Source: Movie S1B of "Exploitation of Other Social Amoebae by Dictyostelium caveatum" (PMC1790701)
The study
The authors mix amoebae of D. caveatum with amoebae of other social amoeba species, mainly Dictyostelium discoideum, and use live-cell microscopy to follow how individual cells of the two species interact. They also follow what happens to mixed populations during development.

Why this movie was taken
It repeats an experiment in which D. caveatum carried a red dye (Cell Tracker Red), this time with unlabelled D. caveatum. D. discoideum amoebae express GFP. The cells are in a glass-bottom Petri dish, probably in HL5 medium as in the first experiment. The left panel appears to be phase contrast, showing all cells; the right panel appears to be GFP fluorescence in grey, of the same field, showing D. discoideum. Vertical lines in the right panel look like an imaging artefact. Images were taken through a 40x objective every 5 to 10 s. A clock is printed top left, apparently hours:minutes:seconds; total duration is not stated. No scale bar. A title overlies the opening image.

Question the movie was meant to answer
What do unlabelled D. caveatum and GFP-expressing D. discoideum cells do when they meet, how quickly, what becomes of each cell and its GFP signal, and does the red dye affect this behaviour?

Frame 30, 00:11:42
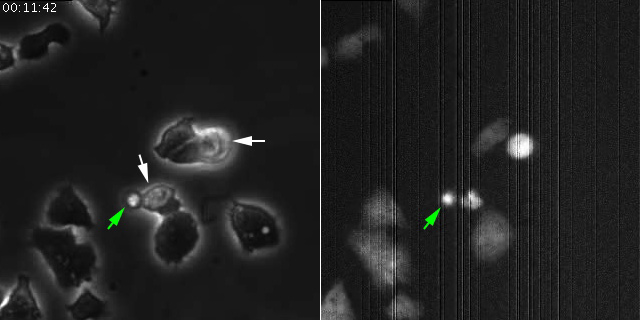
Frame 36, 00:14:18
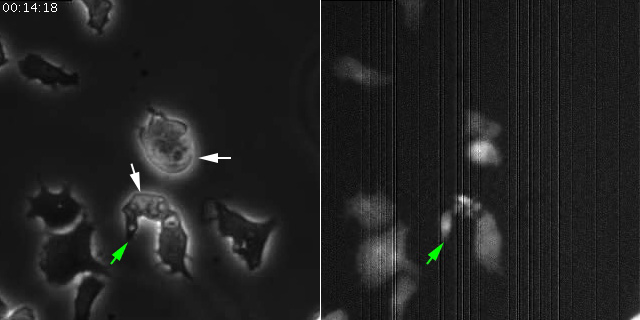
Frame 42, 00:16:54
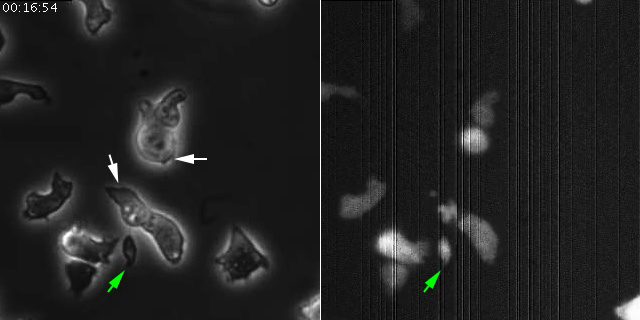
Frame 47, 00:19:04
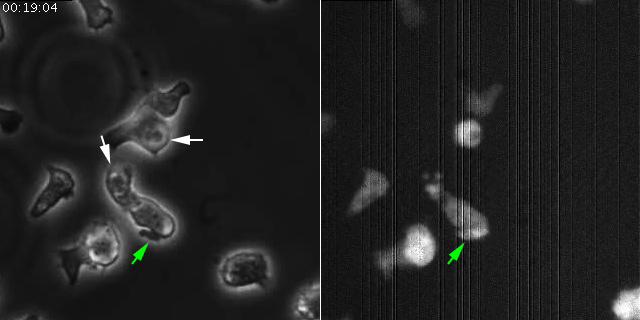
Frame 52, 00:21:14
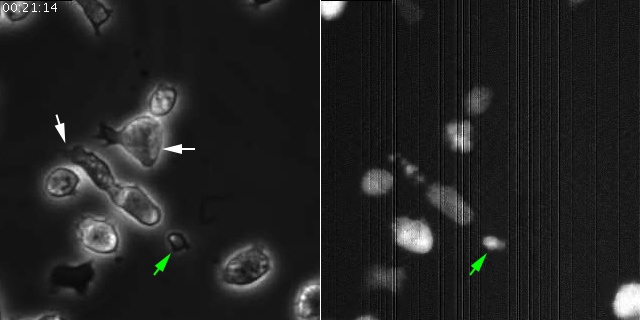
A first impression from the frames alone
Part of an engulfed amoeba breaks out of its predator and crawls away. Seen: a GFP bead bulges out about nine minutes after apparent engulfment. It puts out a foot, stretches, breaks its tether at about 00:16:28, then changes shape and keeps its GFP for about nine minutes. Known: motile cell fragments without a nucleus can crawl for a time in other systems. Inferred: the prey was not killed on uptake, and predation can leave a resealed motile fragment or even a survivor. The background does not predict this outcome.

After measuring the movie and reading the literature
Half-eaten amoeba leaves a crawling piece behind
In one of five filmed meals, a predatory amoeba took in most of a smaller green amoeba but a piece with roughly 30% of the prey's green signal came away about nine minutes later and moved off, an event the authors themselves describe in the movie's legend as incomplete ingestion.

Whether the prey was ever completely enclosed, and whether the piece has a nucleus, cannot be tested here: there is no membrane marker, z-stack or nuclear label. What can be checked is one event, in one of the five meals I could follow (two in Movie S1B, three in S1A).

That event is real. About nine minutes after the first D. discoideum amoeba seems eaten, a GFP bead stands out at the predator's rear. It puts down a phase-dark foot, stretches, comes away by about 00:16:28, and still changes shape and fluoresces when the movie ends nine minutes later. The second playing of the clip is a repeat of the file, not a replicate.

The piece carries about 30% of the prey's GFP (roughly 20,600-26,400 against 69,600-77,000 units) and keeps it. The GFP left in the predator falls to about 9,200-13,700 units, where about 50,000 would be expected without loss. That contrast suggests the piece was outside digestive compartments, though focus and cell thickness also affect the numbers. While free, it covers 78 px of path but only 16 px net in five minutes; its steps resemble those of the faster neighbouring cells, its net travel is the lowest of the five tracks, and fixed marks move at most 1 px. So it moves but wanders, and at 00:17:46-00:19:56 the neighbour it touches may carry it.

'Breaks out of its predator' goes beyond the images. GFP-bearing projections are visible at the predator's edge until about 00:04:20. Against my reading, for a few minutes afterwards all GFP lies inside one smooth outline; but in projection 'inside' and 'attached on top' look alike, and the bead is out of focus when first distinguishable. Incomplete ingestion remains the better account (inference, about 75%).

It is also the authors' account: the legend says the first cell 'is not completely ingested, a small remaining piece of cell crawls', and the Results say live pieces are left behind when prey is large. This prey looks small, a minor mismatch. Figure 1A shows a different, complete meal.

What is new is only the numbers and one open question. Needle-cut Dictyostelium halves reportedly migrate when nucleate and mainly bleb when not, so the remnant might have kept its nucleus and be a survivor. But enucleated Amoeba proteus can migrate, and this piece travels little. The finding scores low: true, single, and pointed out in the source.

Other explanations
1) Escape after full engulfment ('breaks out'): for, the smooth outline at f15-19; against, earlier GFP-bearing projections and retained GFP, though neither excludes a late-closing, non-acidified compartment. Membrane test cannot be run. About 15%. 2) Predator-derived fragment or wrapped egested phagosome: for, emergence at the predator's rear; against, GFP fills the piece, its foot carries GFP from f33, and its GFP did not fall like the ingested part. About 8%. 3) Drift, collision or splice: drift excluded for f50-62, frames and clock continuous; passive transport not excluded at f44-49. About 2%. A stray small GFP cell is not seen arriving.

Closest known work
PMC1790701 (source, opened): same cell, same event, in words; only the numbers are added here. PMC8616307 (review, opened): D. caveatum trogocytosis of D. discoideum, citing Waddell 1982 and Waddell & Vogel 1985 (not opened); passages read do not describe the leftover's fate. PMC4552846 (opened): cites Swanson & Taylor that nucleate halves of cut Dictyostelium resume migration in seconds while anucleate halves bleb and do not migrate, which tempers the reader's 'without a nucleus' analogy. PMC12341899 (opened): enucleated Amoeba proteus still migrate; other species, surgical. PMC2920849 and PMC3430864 (search abstracts only): non-lytic expulsion of whole fungi from macrophages.

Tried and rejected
A first backward GFP tracker jumped to neighbouring cells before f50; replaced by seeded watershed, unreliable at f35, f39 and f44-49. An automatic GFP edge measure failed because a neighbour enters the box; overlays were used. Comparing motility did not separate the piece clearly from intact cells: steps are among the larger, net travel the smallest. The search for Waddell & Duffy 1986 did not return it. Dependence on prey size is untestable with one event.

